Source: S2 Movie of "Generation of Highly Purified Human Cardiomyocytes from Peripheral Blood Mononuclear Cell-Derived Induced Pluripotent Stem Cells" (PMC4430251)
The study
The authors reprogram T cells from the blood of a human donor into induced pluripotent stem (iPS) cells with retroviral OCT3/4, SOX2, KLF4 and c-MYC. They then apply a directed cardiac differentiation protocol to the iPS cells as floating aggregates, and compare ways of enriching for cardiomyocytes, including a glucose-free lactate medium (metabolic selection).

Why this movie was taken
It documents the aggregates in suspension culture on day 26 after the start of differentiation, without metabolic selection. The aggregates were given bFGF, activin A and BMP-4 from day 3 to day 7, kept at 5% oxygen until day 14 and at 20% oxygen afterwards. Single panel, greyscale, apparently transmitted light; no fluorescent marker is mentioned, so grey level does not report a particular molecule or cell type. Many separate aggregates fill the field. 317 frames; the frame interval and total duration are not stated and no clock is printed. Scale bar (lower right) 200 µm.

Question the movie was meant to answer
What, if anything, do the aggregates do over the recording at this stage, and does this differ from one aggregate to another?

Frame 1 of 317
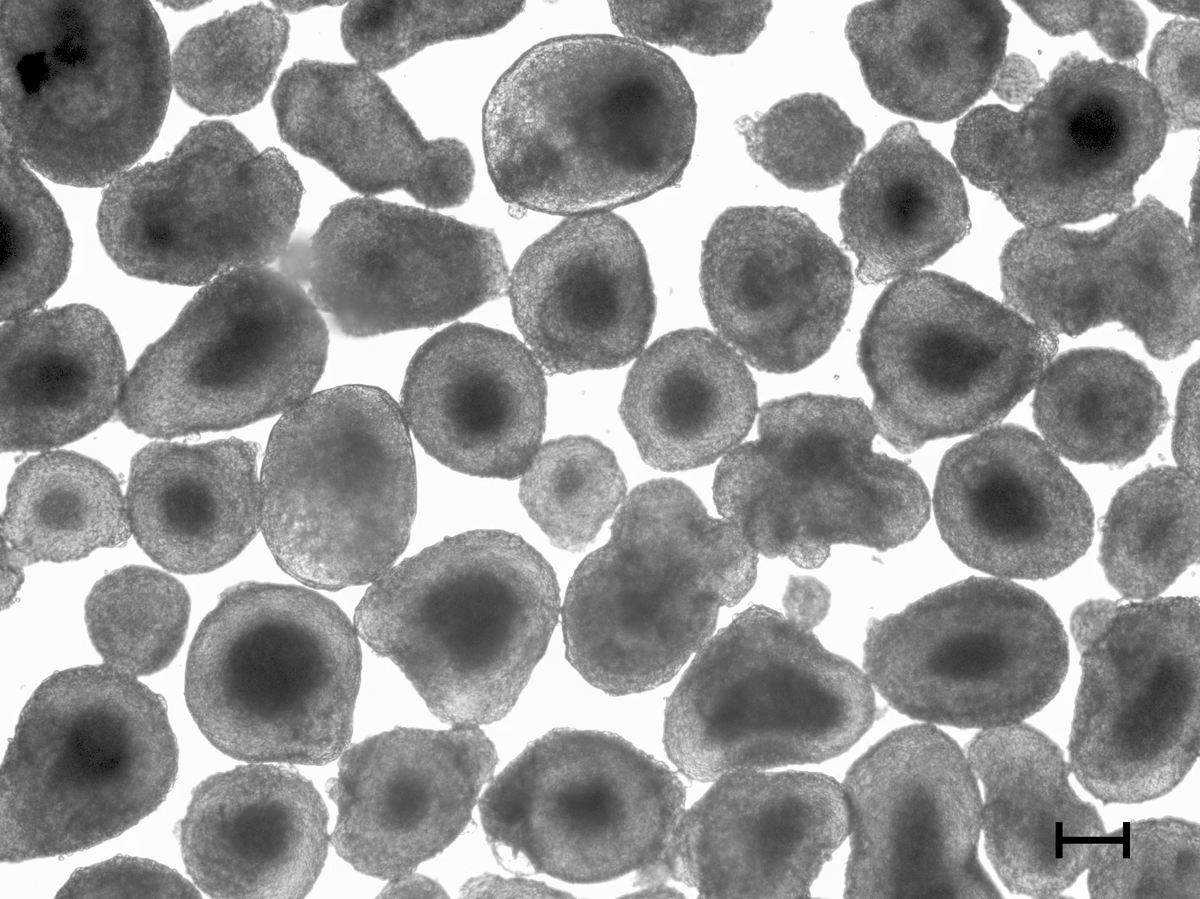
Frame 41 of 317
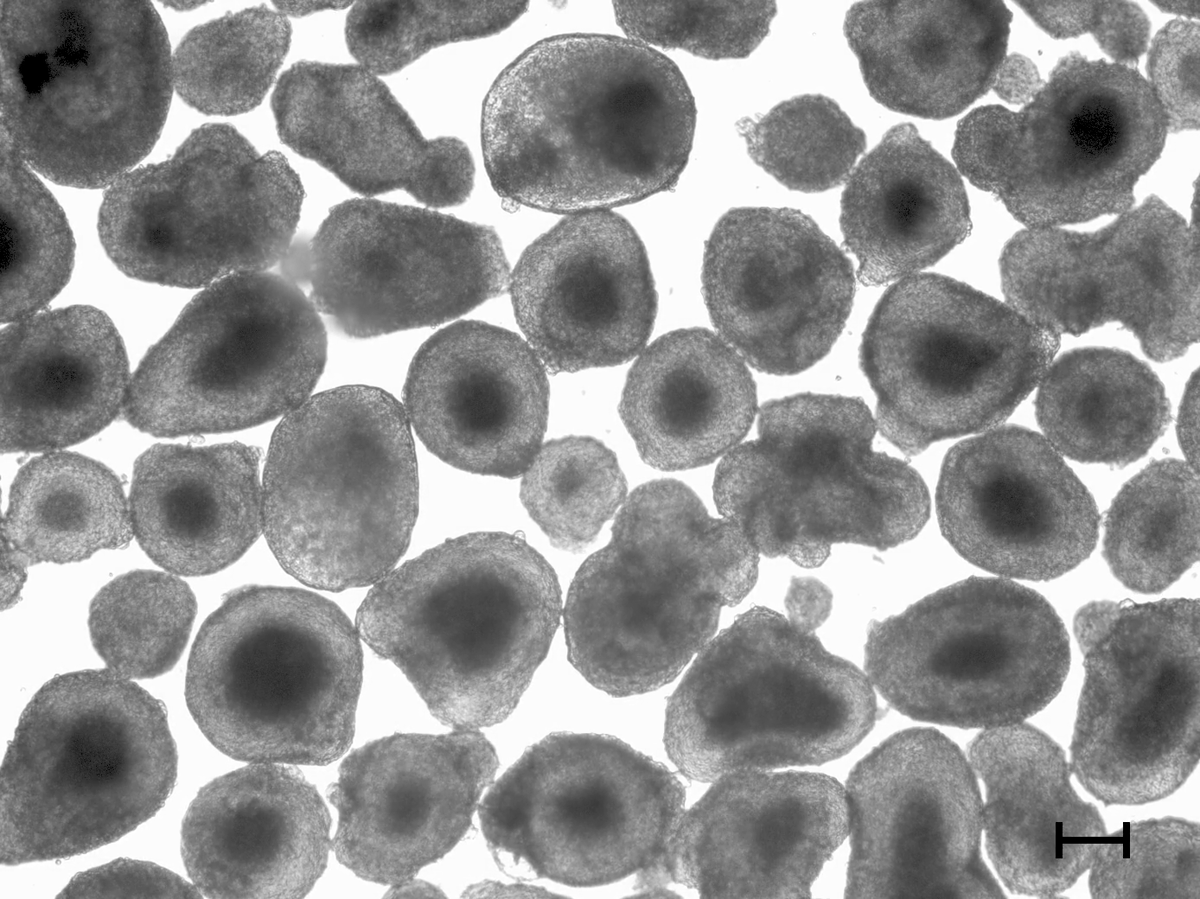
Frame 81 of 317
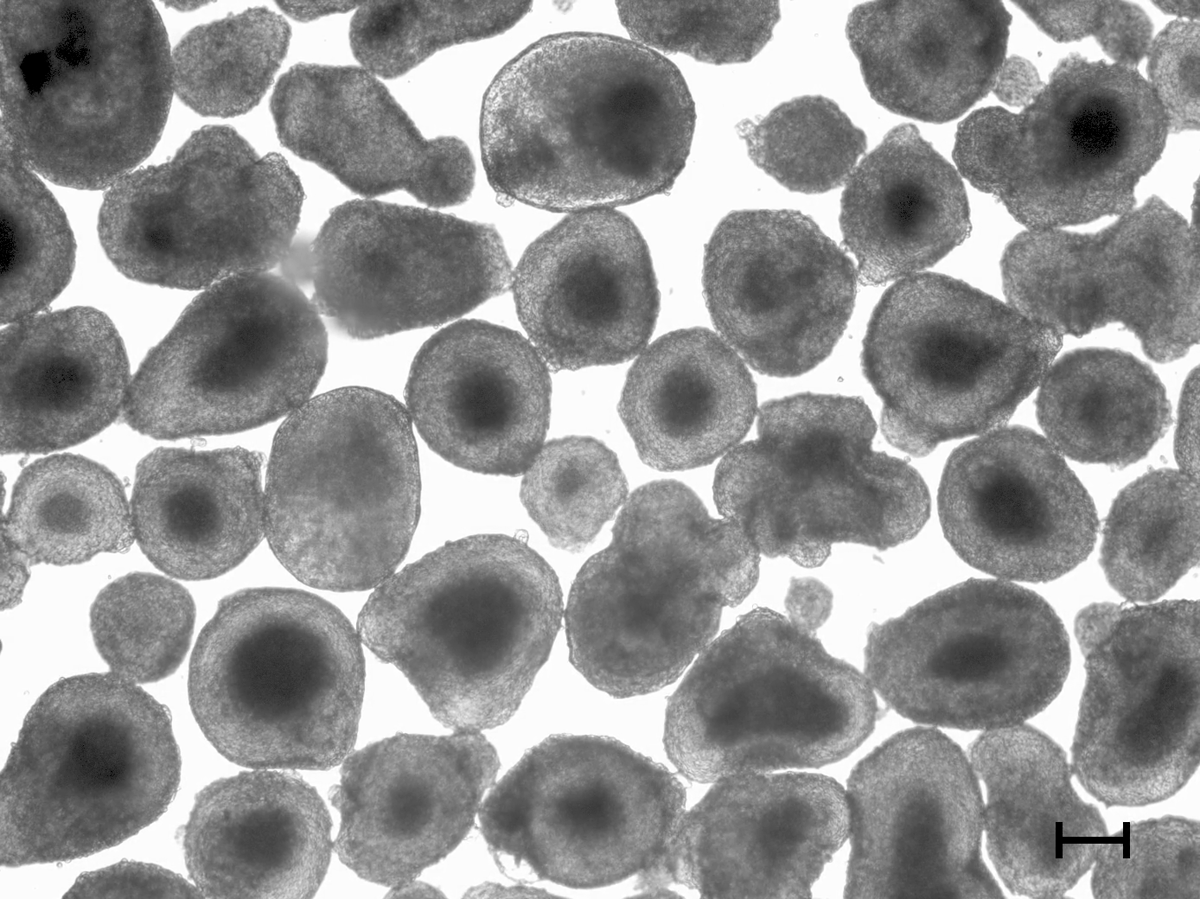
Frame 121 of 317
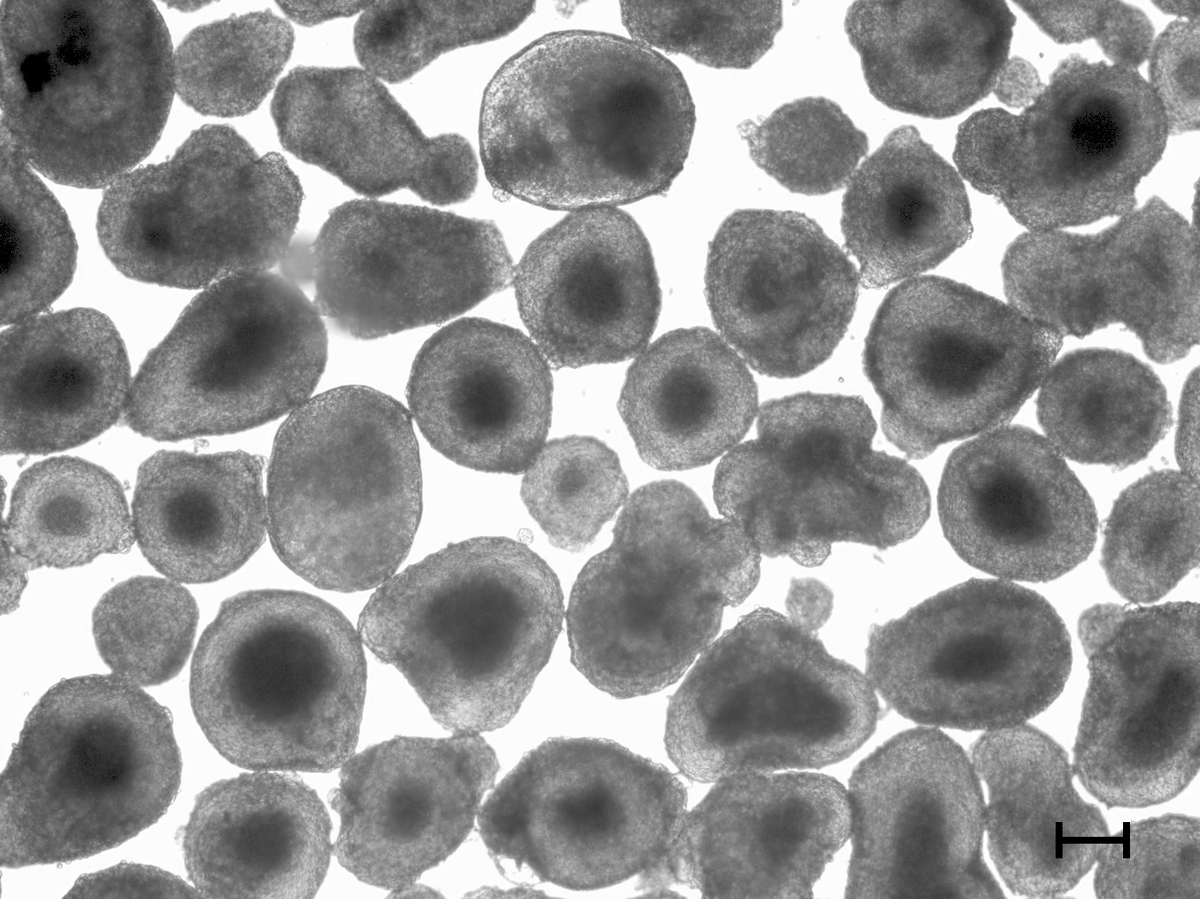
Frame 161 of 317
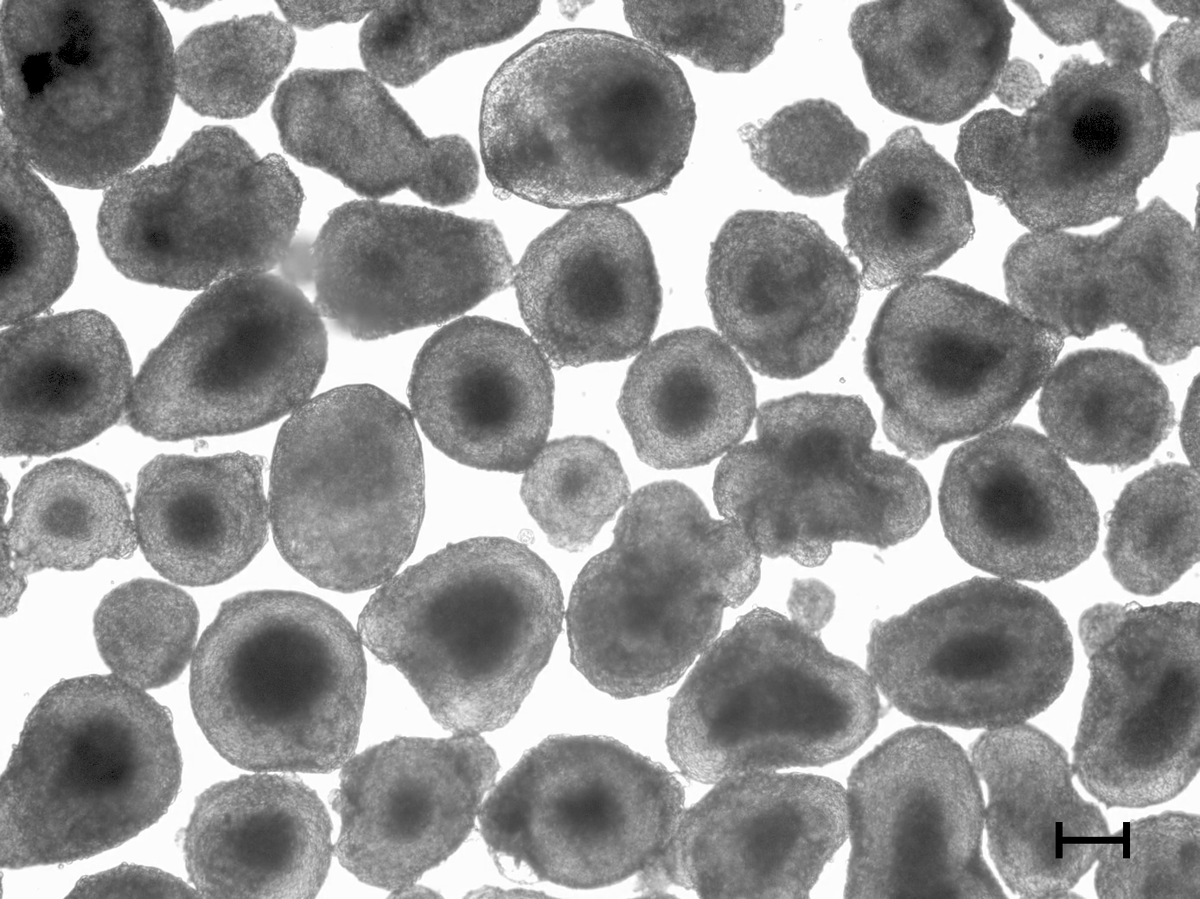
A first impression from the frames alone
Two neighbouring aggregates fall silent and restart at nearly the same time, then repeat at the same interval about half a cycle apart. Seen: both beat in the opening frames, then neither beats visibly for over 250 frames. The lobed one restarts near frame 269 and beats again near 294; the broad-cored one contracts near 281 and again near 306. Both intervals are about 25 frames, offset by about 12. The aggregate beneath the broad-cored one also had a long pause (about frames 37 to 149). Established: independent pacemakers have no reason to restart together. Inference: a local trigger such as stretch through contact, a diffusible factor or a local temperature or medium change may have reached both. Alternatively both are burst firers whose bursts coincided by chance. With two beats each after restart, chance remains a serious explanation.

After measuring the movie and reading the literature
Two beating clusters pause and restart, probably coincidence
Two nearby heart-cell clusters each beat once, stayed still for about 263 frames and restarted 11 frames apart, but with three beats each, and equally good alignments between clusters far apart in the dish, chance is the best explanation.

The test that would decide this, a record long enough for many pauses, cannot be run here: there is one pair, three beats each, and every other movie opened is shorter than the pause. What follows separates what is seen from its untested cause.

Seen: the heart-cell aggregates contract at their own pace. I followed each by optical flow, reading beats from non-rigid motion and area change, which separate contraction from being dragged. The lobed aggregate contracts with onsets at frames 3, 266 and 291, the broad-cored one at 13.5, 277.5 and 303. For about 263 frames between, area strain is flat in both, and difference images show clear contractions on resumption. The second follows the first by 10-12 frames in 3 of 3 beats, including the opening one. Key frames every 12 frames can shift onsets by one to three frames; half-fall lags are 10, 12 and 13.

Cause, inferred: chance is favoured. Three beats at near-constant lag occur in 4 of 64 near pairs and 22 of 531 farther pairs; among strong beaters, 2 of 43 and 11 of 335. Neighbours show no detectable excess, though a small one would be missed. For this pair chance gives 2.5-5.8%, before allowing for its having been picked after watching. Slowing and pauses are common, with 18 gaps over 75 frames, and 25 frames is an ordinary interval.

Against chance: this pair matches best of 595, and the dish's two longest silences belong to near neighbours, as only about 11% of pairs are.

Stretch is unlikely to be sufficient. The aggregate below twists the broad-cored one at each beat; 8 of its 11 beats, seven of them during the silence, are not followed by a contraction. Yet all three contractions do follow one of its beats, at 2.9, 11.3 and 14.1 frames, so a contribution is not excluded. The lobed aggregate's own pull cannot be isolated at the restart.

A link through the passive aggregate that adjoins both would need conduction far slower than the 0.7-11 ms of fibroblast bridges (PMC3123623), assuming ordinary frame rates. A dish-wide change is not established: 26 onsets at 265-290 against 15-27 expected.

The paper says only that aggregates beat. Human cardiac spheroid pairs that synchronise, stop and restart together under mechanical coupling are known (PMC8313529).

Verdict: coincidence of two intermittent beaters, about 70%; coupling, about 10%.

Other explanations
1. Slow electrical link through #22, or weak one-to-one entrainment: about 12%. For: #22 adjoins both; order and lag hold in 3 of 3 beats. Against: #22 shows only small passive motion; the lag exceeds the contraction's half-width (6-7 frames); fibroblast-linked heart cells delay only 0.7-11 ms (PMC3123623). The frame interval is unknown, so the lag in ms is inference. No bridge is seen.

2. Dish-wide change at about frame 265: about 10%. For: onsets rise from 10 (frames 240-265) to 26 (265-290); 8 of 18 post-pause restarts fall at 265-303, across the field. Against: 26 is within the shifted-train range (mean 21, 95% range 15-27); restart clustering p = 0.26. It would not explain the same lag at the opening.

3. Stretch through contact, from #32 or #21: about 6%. For, and against my reading: every one of #24's 3 beats follows a #32 beat that rotated it (10.6, 266.2, 288.6), and the largest swing (2.0 degrees) is at 266. Against: 8 of #32's 11 beats are not followed by #24 within 15 frames, including 7 in the silence (one swing of 0.85 degrees, six of 1.4-1.9); lags when followed are 2.9, 11.3 and 14.1 frames. #21's own pull could not be isolated at 266 and 290, when #32 beat too; at frame 3 it gave only 0.18 degrees. Stretch is therefore not sufficient alone, but could act if #24's readiness varied.

4. Diffusible factor from #21: about 1%. A small molecule needs roughly 20 s for 145 µm (calculation, D about 5e-6 cm2/s); too slow unless frames are seconds apart, which the beat shape argues against (inference).

5. Codec artefact: about 1%. It affects onset timing only; contractions are plain in raw frames.

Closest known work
Nearest, PMC8313529 (opened): pairs of human iPS cardiac spheroids beat independently when uncompressed, synchronised when a plate coupled them mechanically without direct contact, and showed 'temporary arrest' followed by joint resumption. Same: arrest and restart of a pair of human cardiac spheroids. Differs: compression, a mechanical coupler, many beats; here no coupler, three beats each, a lag of 10-12 frames. What is left as new is only an uncoupled-looking pair in ordinary suspension culture with a lagged restart, seen once.
PMC3123623 (opened): heart cells joined by fibroblasts conduct with 0.7-11 ms delay and can lose and regain synchrony. Differs: far shorter delays, deliberate connection.
PMC6773847 (opened by keyword): beat rate variability in human ES and iPS cardiomyocytes, citing Mandel 2012 (not opened). Differs: no paired restart.
PMC5797104 (abstract only): theory of mechanically driven cardiomyocytes, with a bursting regime.
PMC12900431 (abstract only): phase resetting of iPS cardiomyocyte spheroids by light.

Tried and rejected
- Frame differencing with automatic segmentation: merged aggregates, key-frame spikes; replaced.
- Hidden low-amplitude beats: none in area strain; bumps in #24 match #32.
- #32 as sole driver of #24: 3 of 11 beats followed, lags 2.9-14.1 frames.
- Key-frame quantisation as full explanation: onsets only mildly uneven.
- Neighbour effect: 4/64 near, 22/531 farther; strong beaters 2/43 and 11/335.
- Dish-wide restart: 26 onsets against 15-27 expected; p = 0.26.
- Other movies: no paired pause, all too short.
- Withdrawn from my first draft: that #24 beat after #21's opening beat without a tug. #32 had rotated it 1.6 degrees about 3 frames before.

